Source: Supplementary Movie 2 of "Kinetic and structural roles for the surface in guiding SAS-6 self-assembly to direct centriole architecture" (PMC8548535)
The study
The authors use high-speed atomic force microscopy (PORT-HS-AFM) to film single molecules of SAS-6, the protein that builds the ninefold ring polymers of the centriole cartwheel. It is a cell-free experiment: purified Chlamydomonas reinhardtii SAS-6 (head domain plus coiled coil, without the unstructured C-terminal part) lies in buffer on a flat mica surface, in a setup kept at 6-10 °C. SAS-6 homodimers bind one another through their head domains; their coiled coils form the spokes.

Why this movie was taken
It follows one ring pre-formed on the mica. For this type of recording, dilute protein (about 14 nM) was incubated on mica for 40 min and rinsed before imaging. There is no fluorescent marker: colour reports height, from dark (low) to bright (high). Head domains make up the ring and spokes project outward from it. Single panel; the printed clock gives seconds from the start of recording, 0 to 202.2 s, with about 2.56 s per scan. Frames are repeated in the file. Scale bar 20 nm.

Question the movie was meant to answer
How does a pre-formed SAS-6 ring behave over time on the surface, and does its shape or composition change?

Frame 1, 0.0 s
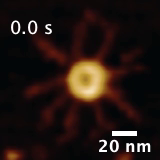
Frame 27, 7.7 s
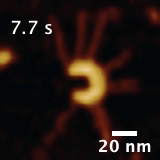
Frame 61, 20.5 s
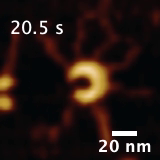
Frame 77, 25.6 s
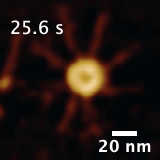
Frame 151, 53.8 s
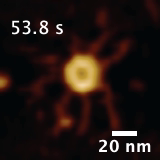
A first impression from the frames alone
One ring steps through closed sizes that fit nine, eight and seven dimers once tip broadening is removed. The frames show closed outer diameters of about 32, 30 and 27-28 nm. Raw diameters understate the change because the tip widens the wall. The open arcs give an in-movie wall width of roughly 11-12 nm. Subtracting it leaves head-centreline diameters near 20-21, 18-19 and 15-16 nm, close to 9:8:7. Spoke counts (about nine, eight, seven) and head-arc lengths (about 58, then 50 nm) agree independently. If right, one physical assembly re-forms closed rings of lower symmetry, so head-head contacts tolerate several angles and closure alone does not enforce ninefold symmetry. The sizes are eye estimates, and absolute dimer number remains inference.

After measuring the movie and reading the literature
One protein ring shrinks by single-subunit steps
In one filmed SAS-6 ring, two of three completed openings were followed by closure at a smaller size, fitting a step from nine to eight to seven building blocks; the paper already reports rings of seven to ten blocks, and why this ring lost blocks is untested.

Two needed tests could not be run: raw height, which would give dimer number directly, and a change of tip force, which would tell spontaneous from tip-driven loss. Repetition was looked for and not found: 0 of 2 other movies show it. Everything below concerns one ring.

SAS-6 dimers join head to head into the ninefold ring of the centriole. The claim is that one ring closes at sizes fitting nine, eight and seven dimers.

The sizes are real. Outer diameter is 30.6 nm in the first two scans, 28.4±0.5 nm for the 32 scans from 25.6 to 105 s, 25.6±0.7 nm in seven scans from 110 to 128 s, and 25.2±0.6 nm in three scans from 192 s. The levels do not overlap at any of six thresholds, except that the last two are the same. A neighbouring particle keeps its size across the second step, so a sharper tip is unlikely there; the first step has no such control.

Of three completed openings, two were followed by a smaller ring. The first lasts from 5 to 23 s; its arc, 55 nm, already matches the next closed circumference. The second is a brief gap at 107.5 s. The third, 130-189 s, brings no further loss: the arc is 47 nm and the ring closes unchanged. The arcs differ by 7.9 nm, about one dimer. Loss of one dimer at each of two openings is the best reading.

Absolute number is less secure. Spokes counted at outer radii give nine, eight and seven, but nearer the hub the first state gives eight or seven, and Fourier power does not support nine. Centrelines of 19.7, 17.5 and 14.7 nm are near 9:8:7, yet neighbouring triplets fit the sizes about as well, and head spacings of 7-8 nm would give fewer dimers.

The wider idea is not new. The paper reports closed rings of seven to ten dimers, larger with symmetry, with reversible opening and dimer loss; earlier cryo-EM of the same fragment found eight- and nine-fold rings. What I did not find is one ring followed down through symmetries. The authors kept only sequences without symmetry change and cite this movie for rings without gain or loss, which does not hold across its full length. In Movie 1, one ring reopens and recloses at about the same size, so shrinkage is not a necessary result of opening.

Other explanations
(1) Tip or display change: the neighbouring particle keeps its size across the second step (minor axis 9.06±1.18 nm in 16 B detections, 9.36±2.06 in 8 C, 8.74±1.55 in 17 later), and the background median stays at 12.9 versus 12.7. No such neighbour was available for the first step. Its error is about 1-2 nm per detection. About 3%. (2) Same dimer number, tighter packing or tilt: disfavoured by shorter arcs and fewer spokes; raw height is missing. About 5%. (3) Loss of dimers with a different absolute count (8/7/6 or 10/9/8): not excluded by size; spoke counts and the paper's 7-10 range disfavour it. About 14%. (4) Loss caused by the scanning tip: cannot be tested here; it changes the cause, not the sizes.

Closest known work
Nearest, opened: PMC8548535, the source: same protein, closed 7-10-fold rings, reversible opening, dimer loss. Left as new: only the worked example of one ring resealing smaller twice. PMC5376648 (opened): same truncated CrSAS-6, 60% eight-fold and 40% nine-fold, nine-fold hub 22.1 nm; static cryo-EM. PMC8217511 (opened): about 80% nine-fold, 20% eight-fold, some ten-fold with a monobody; ring symmetry from static cryo-EM. PMC3939493 (opened): nine-fold Leishmania SAS-6 crystal; the passage returned does not concern ring size change. PMC3089914 (search opening only): nine-dimer model. The 2018 paper on this AFM method and SAS-6 was not found in the open collection, so it is unchecked.

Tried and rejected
Raw ridge diameter gives the same order, but the tip-filled centre shifts the ridge in small rings. Angular Fourier power peaks at 7 for A, 8 for B, 7 for C and D; the A result goes against nine, and the test is weak because spokes swing and merge. Spoke counting on open arcs gives means of 4.8-7.3 depending on radius, not usable to fix arc dimer number. A first free-particle control was noisy (41.8±16.0 versus 60.0±25.3 nm2) and was redone with the tracked neighbour. Movie 1's apparent 32.5 to 30 nm drop was a stuck bright particle.

